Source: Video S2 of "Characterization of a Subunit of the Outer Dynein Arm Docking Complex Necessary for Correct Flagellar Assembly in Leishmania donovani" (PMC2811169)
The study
The authors characterise LdDC2, the parasite's putative version of a 70 kDa subunit of the outer dynein arm docking complex. In the green alga Chlamydomonas this complex attaches outer dynein arms, which are motors, to the microtubules of the flagellum. They replaced both copies of the lddc2 gene with drug-resistance markers (neo and pac) and compared the mutants with wild type.

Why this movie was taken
To record the behaviour of live cells of null mutant clone 1 (Δlddc2 n/p-1), cultured as promastigotes, the insect-stage form. Companion movies show wild type (Video S1) and a second null mutant clone (Video S3). It is a single panel of transmitted-light-type images; no fluorescent marker is mentioned for it. The paper does not state the microscope mode, magnification, frame interval, duration or scale, and does not explain the straight lines crossing the field. The file has 525 frames.

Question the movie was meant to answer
What movement, if any, do promastigotes without lddc2 show, both within the cell's own position and across the field?

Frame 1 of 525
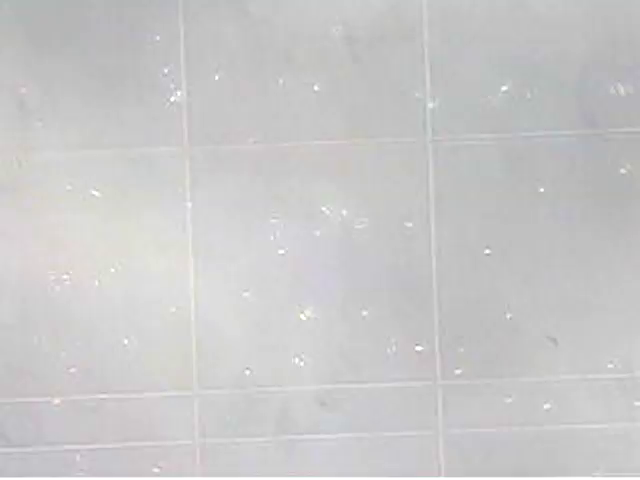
Leishmania promastigotes live in the sand fly gut and swim with one flagellum emerging from the cell's anterior end. Inside it, dynein arms make neighbouring microtubule doublets of the axoneme slide, and the anchored doublets turn sliding into bending. In wild-type trypanosomatids, waves usually run from flagellar tip to base and pull the cell forward flagellum first; base-to-tip beats help it reorient. Outer dynein arms supply much of the power, and in Chlamydomonas the docking complex fixes them to the doublets. Without LdDC2, these arms would probably fail to attach, while inner arms might still drive some bending. The movie therefore separates two questions: do the mutant cells wriggle or turn in place, and do they travel?

Here the Δlddc2 promastigotes are sparse in fluid, some alone and others in small groups that could be clumped or dividing cells. Many bodies look compact and refractile rather than long and slender, which would suit a rounded mutant shape, although low resolution and end-on orientation could also explain it. Faint, doubled outlines suggest that some cells lie out of focus. Flagella are not resolved, so beating must be inferred from body movement. The ruled lines, probably a counting chamber, provide fixed landmarks; one still cannot show motility.

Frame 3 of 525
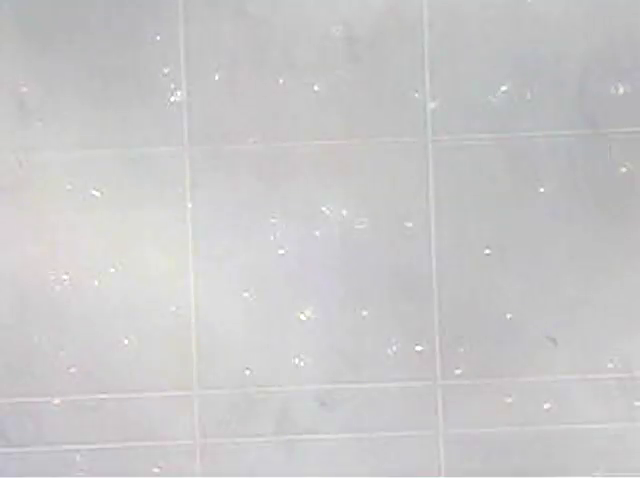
Over this interval, the Δlddc2 promastigotes do not travel: single cells and clusters keep their places relative to the ruled lines and to each other. A few cells shimmer slightly, such as a faint out-of-focus group beside a ruled line and a cell near the top that looks a little more drawn out. These changes are no larger than compression flicker, so they are not evidence of wriggling.

This does not yet show that the flagella are paralysed. Leishmania flagella beat many times per second in other work, and many frames here are duplicates, so at ordinary video rates these frames would probably span only a beat or so, too short for even a swimming cell to go far. Drift of the fluid is also negligible so far, which helps: if a cell later shifts alone while its neighbours stay put, its own flagellum is the likelier cause.

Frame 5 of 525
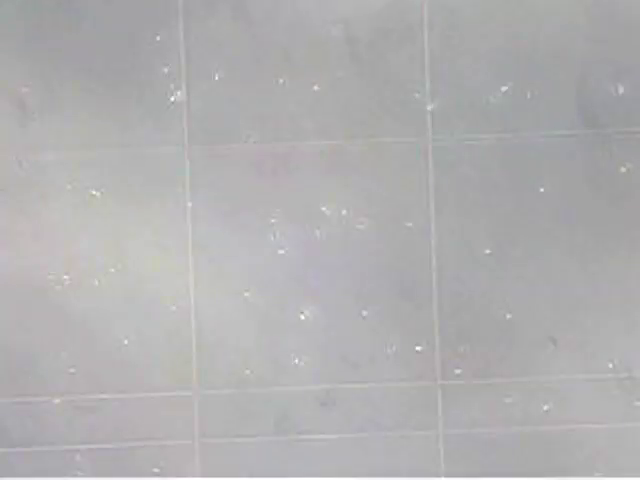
The Δlddc2 promastigotes still make no progress across the field: cells and clusters alike keep their places against the ruled lines and their neighbours. Nearly all the cells look fainter, but the background dims with them in a single step, so this is an exposure change and not cells rounding up, sinking or dying together.

The free cell beside the upper part of the right-hand long ruled line keeps its distance from that line, so it gives no sign of a stroke that carries the body. Several cells do change outline across the step, including this one and the cell lying on the line, but even compact, motionless neighbours flicker as the exposure changes. Small flagellar bends therefore cannot be separated from the imaging here. Shape changes that continue under steady exposure, in some cells and not in equally bright neighbours, would be better evidence of active bending.

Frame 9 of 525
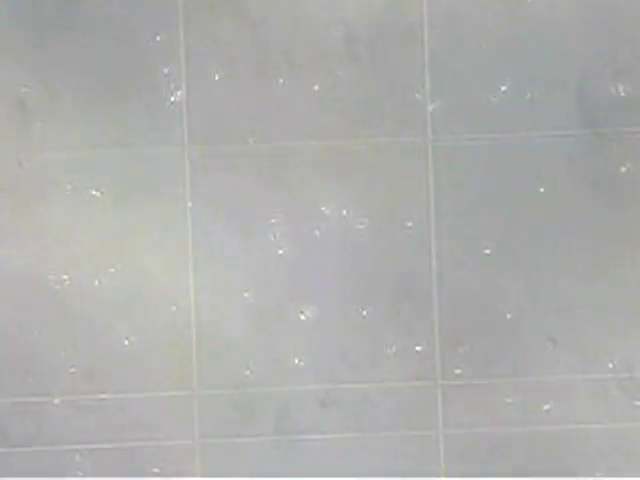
The Δlddc2 promastigotes still do not swim: single cells and groups alike keep their places against the ruled lines, including the free cell beside the upper right-hand long line. The exposure is now steady, and a few bodies seem to move where they are. The lower of two cells near the right edge and the cell lying on the upper right-hand long line change outline from frame to frame more than most neighbours do. Weak flagellar bending, perhaps driven by inner arms, could rock the bodies like this, but so short an interval cannot show whether the movement repeats.

One cell just below the central group goes from a blurred double outline to a more compact spot with almost no sideways movement. It had been compact before the exposure step, and some neighbours sharpen too, so recovery of the image explains this at least as well as a tilt. So far the evidence is for no net travel, not for paralysed flagella.

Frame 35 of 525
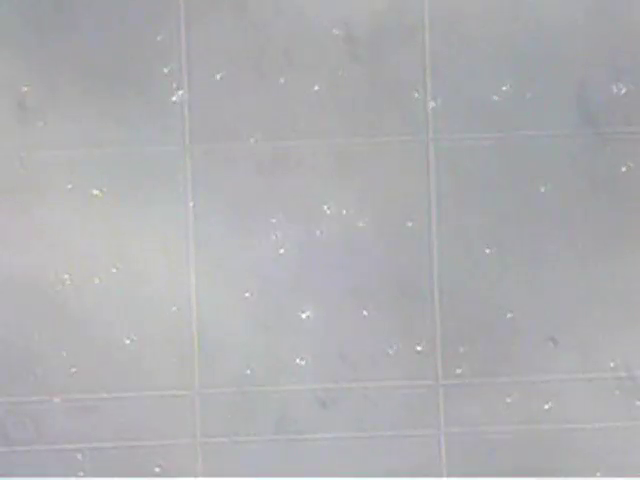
A few Δlddc2 promastigotes now wriggle on the spot, while none swims. The cell lying on the upper right-hand long line, the lower of the two right-edge cells, a faint cell beyond the small upper right group and an oblique cell between the paired horizontal lines, right of the long line, all change outline from frame to frame. Equally bright cells close by stay unchanged, so compression or illumination does not explain it. If playback is near real time, the changes are also too quick for Brownian rotation, which turns a cell-sized body by only a few degrees in that time. Weak flagellar bending, perhaps by inner arms, is the likelier cause, although the flagella themselves are not clearly resolved.

This movement yields no travel. In about a second, a wild-type Leishmania in other work would swim a body length or more. A tiny late shift is shared by cells and ruled lines, so the chamber itself moved slightly. A cell near the top of the central column goes from a ring to a compact spot at that moment, as other cells dim and the focus begins to change, so it need not have tilted.

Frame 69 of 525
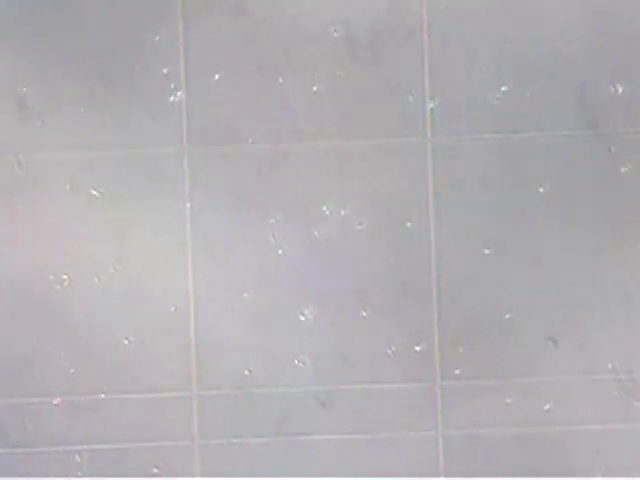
The Δlddc2 promastigotes still do not swim, but the same few keep wriggling in place: the cell on the upper right-hand long line, the lower right-edge cell and the oblique cell between the paired horizontal lines keep changing outline beside motionless neighbours. Continued movement without travel suggests that their flagella bend too weakly, or in too uncoordinated a way, to propel the body, or that the cells are held to the glass.

Midway, nearly all cells and the lines blur, then recover, while the chamber shifts sideways by a fraction of a cell length and comes back. This is refocusing or a nudge to the chamber. It also explains why the right-hand cell of the central group, compact at the start, ends as a ring: it was a ring before the focus changed, so its body need not have tilted. The free cell beside the upper right-hand long line ends about half a body length farther from it, mostly as the chamber moves back, so fluid stirred by the nudge could have carried it.

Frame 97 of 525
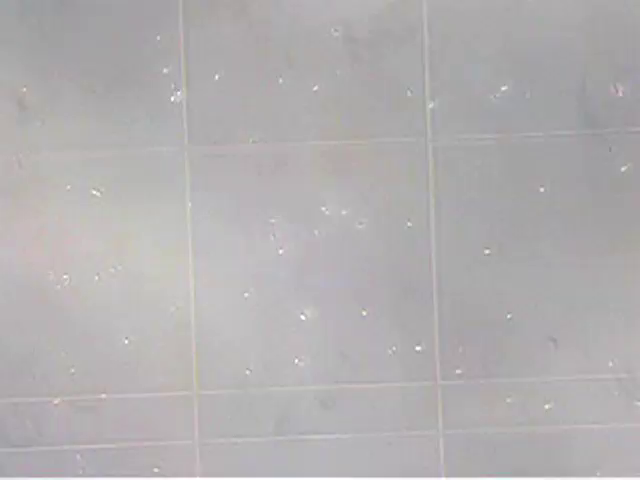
The Δlddc2 promastigotes make no run across the field, although a few still move where they are. With the focus steady again, the cell on the upper right-hand long line, both right-edge cells and the oblique cell between the paired horizontal lines keep changing outline, while most others do not. Such a contrast between neighbours points to weak flagellar bending in a minority and not to a shared imaging effect.

The free cell beside the upper right-hand long line moves a little farther from it early on, then stops, which is drift and not a run. The right-hand cell of the central group stays ring-like throughout, as expected for a motionless body at a steady focus. A cell below the central clump becomes more compact without travelling, and several others change only in the last frame, with the whole image, so a compression refresh is the simpler reading there. Many cells are in focus together with the lines, so they may have settled near the glass, where adhesion could add to any loss of outer-arm thrust.

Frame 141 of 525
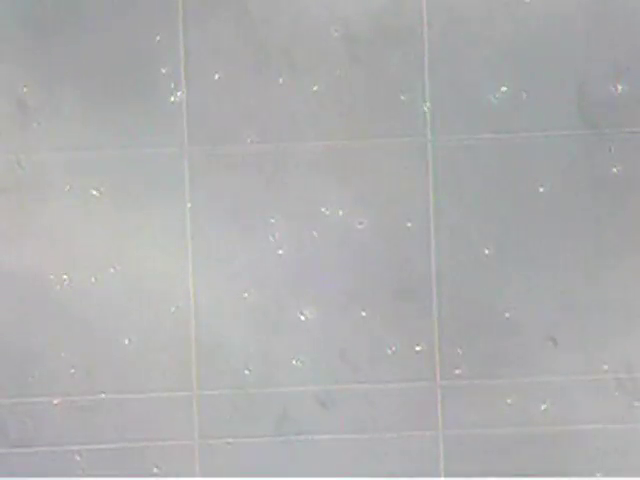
Several loose Δlddc2 promastigotes are suddenly displaced together, and they appear to be pushed, not to swim. The lower cell near the right edge, two beside the upper right-hand long line and one near the lower right all move by up to about a cell length toward the left-hand long line within a few frames. At the same moment the chamber shifts slightly and the cells dim, as if the focus or stage had been touched. Many other cells hold their places against the lines. A brief pulse of fluid that moves loosely held cells, and leaves those stuck to the glass, explains this better than several flagella starting in one direction at once.

After the pulse the right-edge cell stays where it was left, so no sustained run follows. It still wriggles, as do the cell now overlying the long line and the oblique cell between the paired horizontal lines. Their weak bending therefore continues whether or not fluid has moved them, and it still produces no travel of its own.

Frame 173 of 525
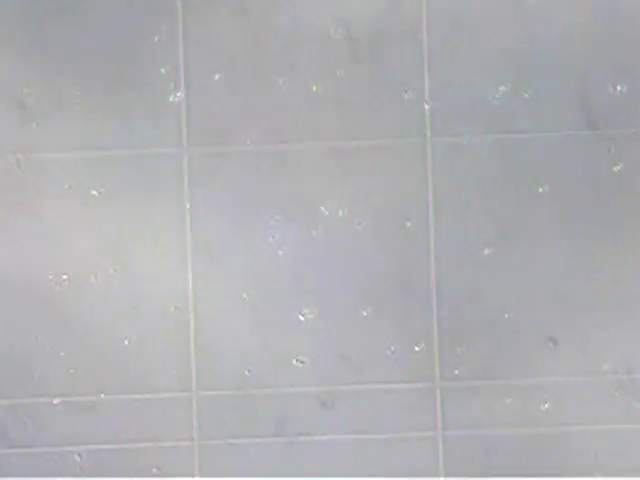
The loose Δlddc2 promastigotes partly move back after their shared displacement, and none swims. The free cell beside the upper right-hand long line returns toward it by about half a body length, and the lower right-edge and lower right cells also step or creep back. Recoil after a push fits settling fluid or a flexible tether, such as a cell held by its flagellum, better than a steady current or swimming.

The two lower central clumps broaden about midway into ovals and keep that form, but cells elsewhere dim over the same frames while the ruled lines stay clear. The focus has therefore probably moved away from the cells, and the clumps need not have rolled. The wriggling continues: the cell on the long line, the lower right-edge cell and the oblique cell between the paired horizontal lines still change outline far more than compact cells nearby. Weak flagellar bending, perhaps by inner arms, explains this movement in place, which is separate from the slow recoil.

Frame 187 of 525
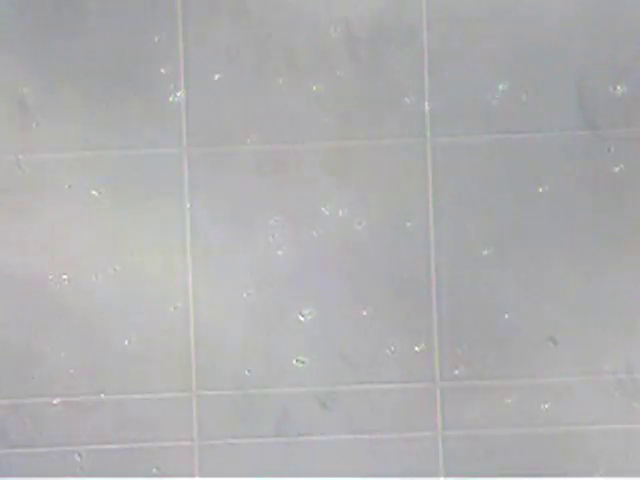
The Δlddc2 promastigotes stay essentially where they were, and none starts to swim. A few still wriggle in place, most clearly the oblique cell between the paired horizontal lines and the lower right-edge cell, while compact neighbours hardly change. The two lower central clumps keep their broadened oval outlines because the cells remain out of focus, so those shapes say nothing about tilt or beating.

The free cell beside the upper right-hand long line moves a little over half a body length along the line and looks fainter, while the cell on the line stays put. The chamber is steady over this interval, so a shared nudge does not explain the step. An occasional weak flagellar stroke is possible, but the cell is blurred, so a turn of the body could look like movement. Its earlier steps ran toward and away from the line, which argues against sustained propulsion.

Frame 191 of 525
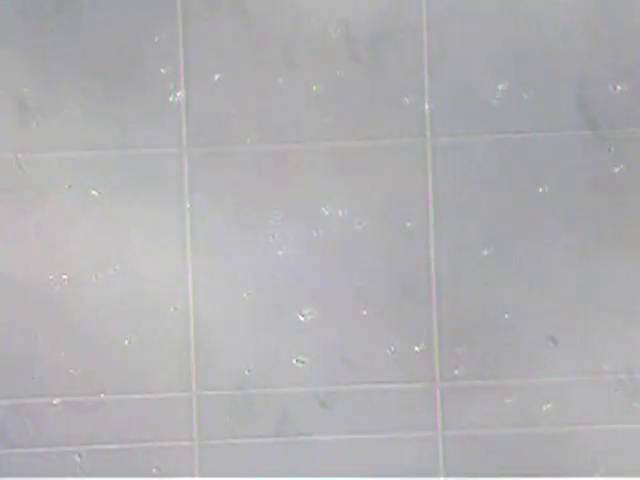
The Δlddc2 promastigotes do not travel over this short interval, but a few still move in place. The oblique cell near the lower right, between the paired horizontal lines, and a faint cell beyond the small upper right group change outline several times more than most cells do. They have done so repeatedly, so weak flagellar bending is a better reading than flicker, although a few frames cannot show a beat.

The other cells and groups hold their places. The two lower central clumps keep the same oval outlines because the focus is still off the cells, so they show neither a stable tilt nor the absence of beating. The free cell beside the upper right-hand long line barely moves, and its earlier step does not develop into a directed run. So short an interval adds little to the case for lost thrust, but it fits the pattern so far: movement within the cell's own position, without progress.

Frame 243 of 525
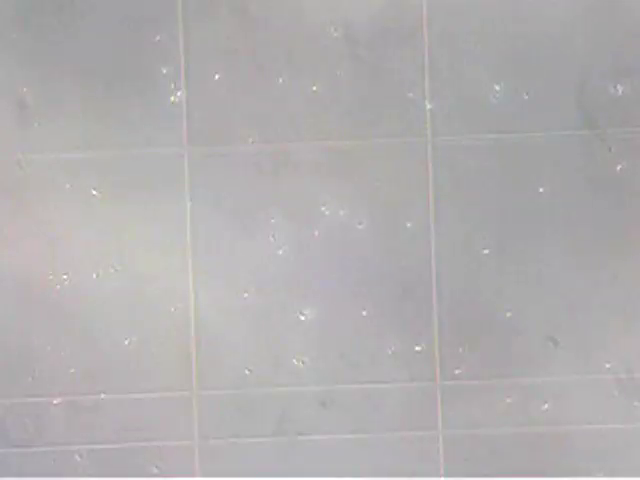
The Δlddc2 promastigotes still do not swim across this longer interval, with shifts of about a cell width at most, while the same few go on wriggling. The cell on the upper right-hand long line, the lower right-edge cell, the oblique cell between the paired horizontal lines and members of the small upper right group change outline throughout, beside neighbours that look the same in almost every frame. Persistence over so many frames makes weak flagellar bending more convincing than chance flicker or slow Brownian turning.

Late on, most cells brighten together as the focus returns to them. The lower central clumps lose their ovals at that moment, and a faint cell near the lower right edge becomes a clear compact spot, so neither change needs a body to tumble. The brighter member of the small upper right group begins to shift toward the long line by about half a body length while its neighbours stay near. The focus change does not explain that displacement, which could be slow drift on a loose attachment or weak bending.

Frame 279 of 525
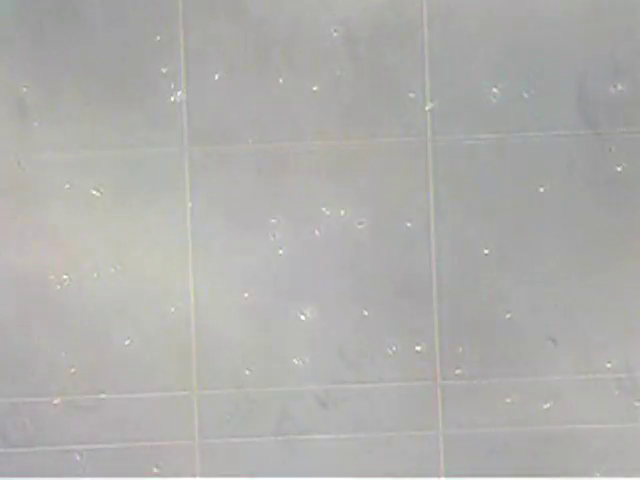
The Δlddc2 promastigotes still do not swim. Cells and groups on both sides of the long lines keep their places, and even the free cell beside the upper right-hand line moves by only a fraction of its length. A minority still wriggles: the cell on that line, the lower right-edge cell and the oblique cell between the paired horizontal lines change outline several times more than quiet neighbours, as expected if their flagella bend without useful thrust.

The two lower central clumps briefly regain oval outlines midway, as cells across the field dim and the chamber image shifts by about a micrometre if the rulings are standard, then lose them as both recover. A short loss of focus explains this, with no need for the clumps to roll. A faint cell left of the bright pair near the lower right-hand line also becomes clearer during the recovery and stays so without travelling. Adhesion may still help hold the wriggling cells, and the motor that bends them is not identified by the movie.

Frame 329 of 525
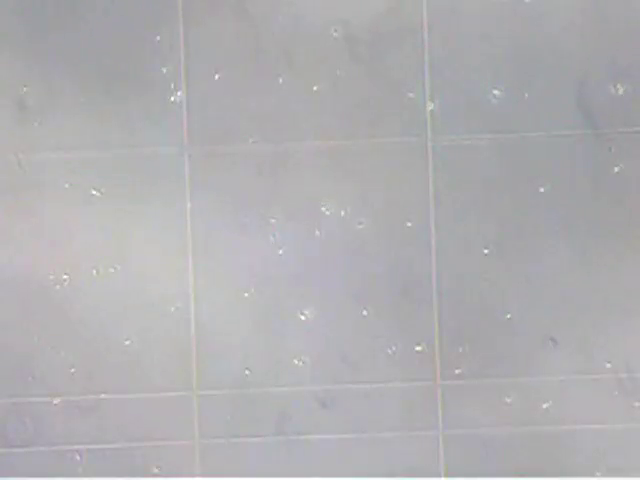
The Δlddc2 promastigotes still do not swim, and the difference between wriggling and quiet cells is now especially clear. With the focus steady for most of the interval, the lower right-edge cell rocks its compact body beside a faint extension that may be part of its flagellum, and the oblique cell between the paired horizontal lines shortens, lengthens and turns slightly. The cell on the upper right-hand long line also changes from frame to frame. A single round cell near the right edge group stays almost identical. Weak flagellar bending fits this selective, repeated movement, while the lack of travel fits poor thrust, adhesion or both.

A single cell above and to the left of the brighter central clump fades and returns at the same spot during a brief dimming of the field, so focus is the likely cause. In the small upper right group, the brighter cell swings in toward its partner until the two look like one broader body. They may be loosely associated cells or one dividing pair.

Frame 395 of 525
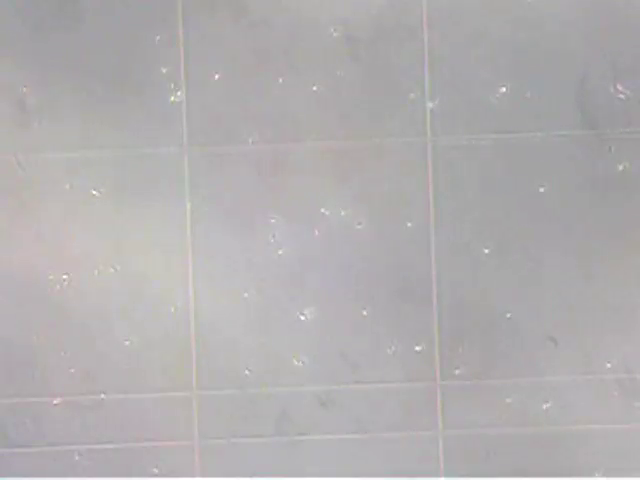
The Δlddc2 promastigotes still do not swim, but a few bodies in the upper right compartment shift slowly. The brighter member of the small group swings away from the upper right-hand long line by nearly a body length, undoing its earlier move toward the line, and ends as one compact bright body. Going out and returning to about the same place suggests a loosely tethered cell or slow local flow, not a run. The lower right-edge cell also creeps outward, and the upper one gains an oblique part on its lower side, perhaps by turning.

Wriggling in place continues in the lower right-edge cell, the cell on the long line and the oblique cell between the paired horizontal lines, while most neighbours do not change. The central clumps do not move. The lower one briefly turns oval as other cells dim and the chamber image shifts, then recovers with them, so that change is a loss of focus. Weak bending without progress would fit reduced dynein power, though the movie does not show which arms remain.

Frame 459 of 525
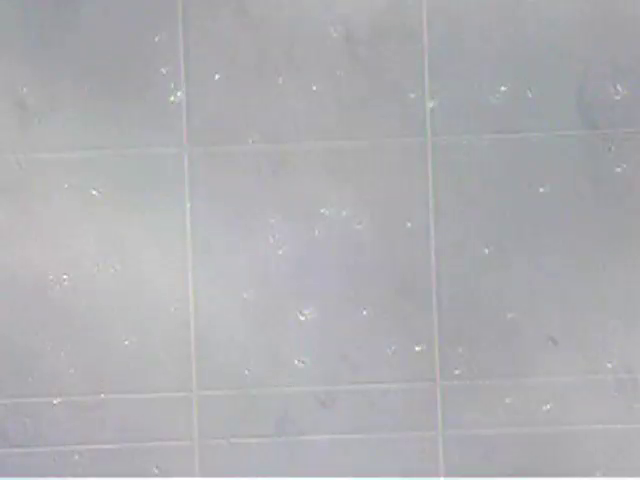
The Δlddc2 promastigotes still do not swim. The brighter member of the small upper right group has stopped swinging and stays where it was, and the lower right-edge cell moves by only a small fraction of its length overall. Displacement that stops within a body length suits a loose tether, slosh or jostling better than sustained flagellar thrust.

The right-edge cell nevertheless rocks from frame to frame, its compact body moving up and down beside a faint extension. The oblique cell between the paired horizontal lines and the cell on the long line also keep changing shape. Quiet cells of similar brightness do not, so weak flagellar bending remains the best reading.

The small group opens from one compact body into an oblique, drawn-out pair and ends as a bright spot with a fainter one beside it, so its compact look was probably a temporary overlap of loosely associated cells. The upper right-edge cell goes from oblique to more upright. In the lower left compartment cells keep their places and fade with the whole image, so they could be settled, stuck or simply without thrust.

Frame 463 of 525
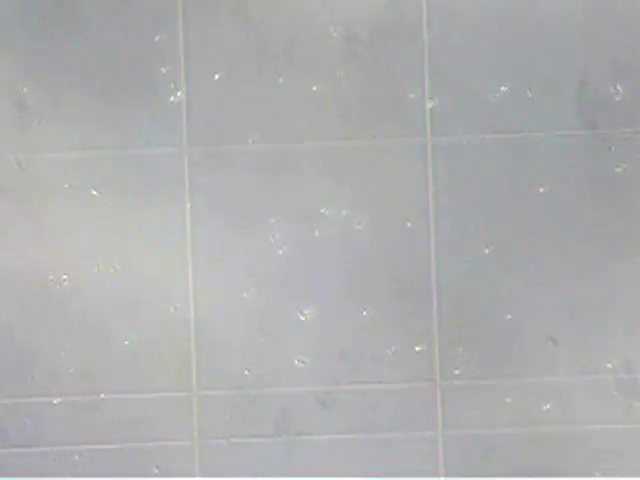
The Δlddc2 promastigotes do not travel over these few frames. Single cells and clumps hold their places against the ruled lines, including the loose cells of the upper right compartment. The small group there stays as a bright spot with a fainter partner, so its members neither separate further nor overlap again.

The cell on the upper right-hand long line and one or two cells right of the lower long line still change outline more than most neighbours. This continues their earlier wriggling, although over so few frames a gradual sharpening of the image cannot be ruled out as part of the cause. At ordinary video rates the interval would hold only a few beats at most. It adds little on its own, but it gives no sign that the movement in place has stopped or turned into swimming.

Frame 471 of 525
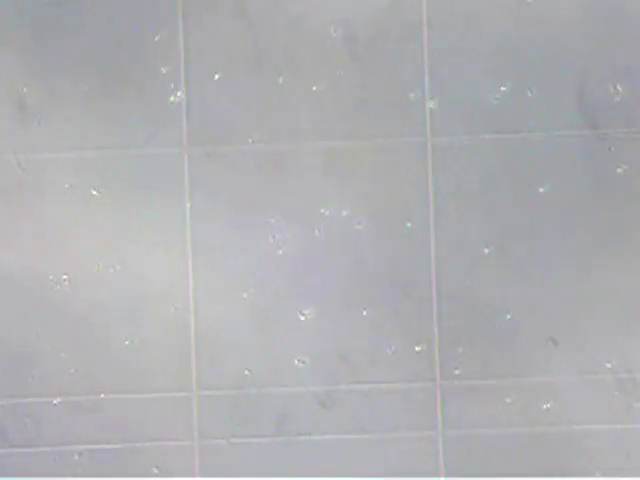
The Δlddc2 promastigotes still do not swim over this short interval. Cells on both sides of the lower right-hand long line keep the same spacing from it and from each other, so neither flagellar thrust nor a fluid current carries them by a detectable amount.

Movement within the cell's own position goes on in a few of them. The cell on the upper right-hand long line and the oblique cell between the paired horizontal lines keep changing outline, while compact neighbours barely differ from frame to frame. Weak flagellar bending, perhaps by inner arms, would explain this.

In the upper right group the fainter member becomes more distinct below and beside the bright one, without leaving its place. The upper right-edge cell looks rounder as its lower part fades, and it now hardly changes from frame to frame, unlike the lower one. Wriggling is therefore not shared by all loose cells, which argues against fluid jostling as its only cause.

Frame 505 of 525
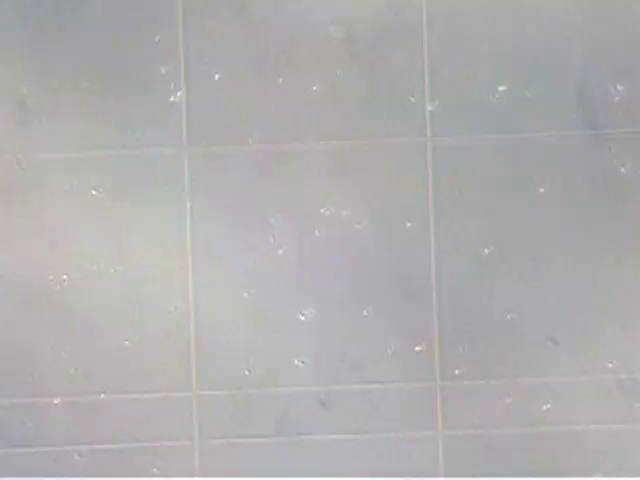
The Δlddc2 promastigotes still do not swim: cells and clumps on both sides of the long lines keep their places, so nearly the whole record passes without any cell I can follow making a run. The cell on the upper right-hand long line, the oblique cell between the paired horizontal lines and the lower right-edge cell still wriggle, while most neighbours and the upper right-edge cell are quiet. The active cells therefore keep bending for a long time without gaining distance.

The free cell beside the upper right-hand line sharpens from a blurred oval into an oblique body late on and ends slightly farther along the line, perhaps by turning. The lower right-edge cell creeps a little farther from the line. One single cell to the right of the brighter central clump switches from a compact spot to a broader, two-part outline within one frame and then keeps it. Such an instant, lasting switch fits a compression refresh better than a body tilting.

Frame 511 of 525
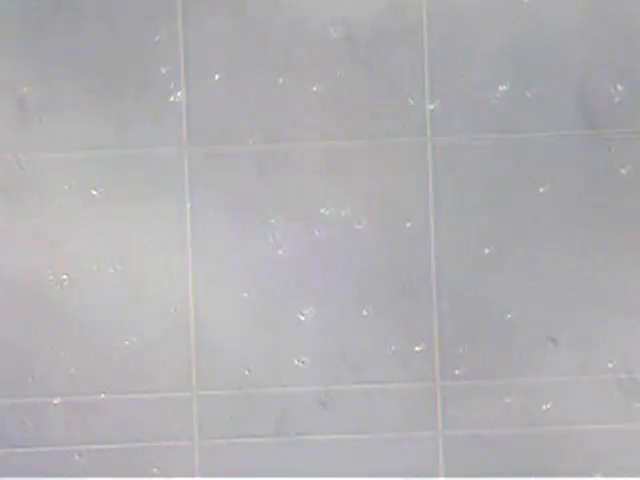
The Δlddc2 promastigotes do not swim over these few frames. Cells and clumps on both sides of the lower right-hand long line keep their spacing from it and from each other. The cell on the upper right-hand long line and the oblique cell between the paired horizontal lines still change outline more than quiet neighbours, so their wriggling in place continues.

The free cell beside the upper right-hand line moves by less than its own width, but its outline changes from a cross-like to a more oblique form, as a turning body might. Several faint cells become clearer, including one near the bright cell in the left compartment and the fainter partners of the upper right group. They do so in place as the image recovers from a compression refresh, so they need not have tilted or risen. The single cell to the right of the brighter central clump keeps its two-part outline and shows no repeating beat. So short an interval adds little to the longer record of movement without travel.

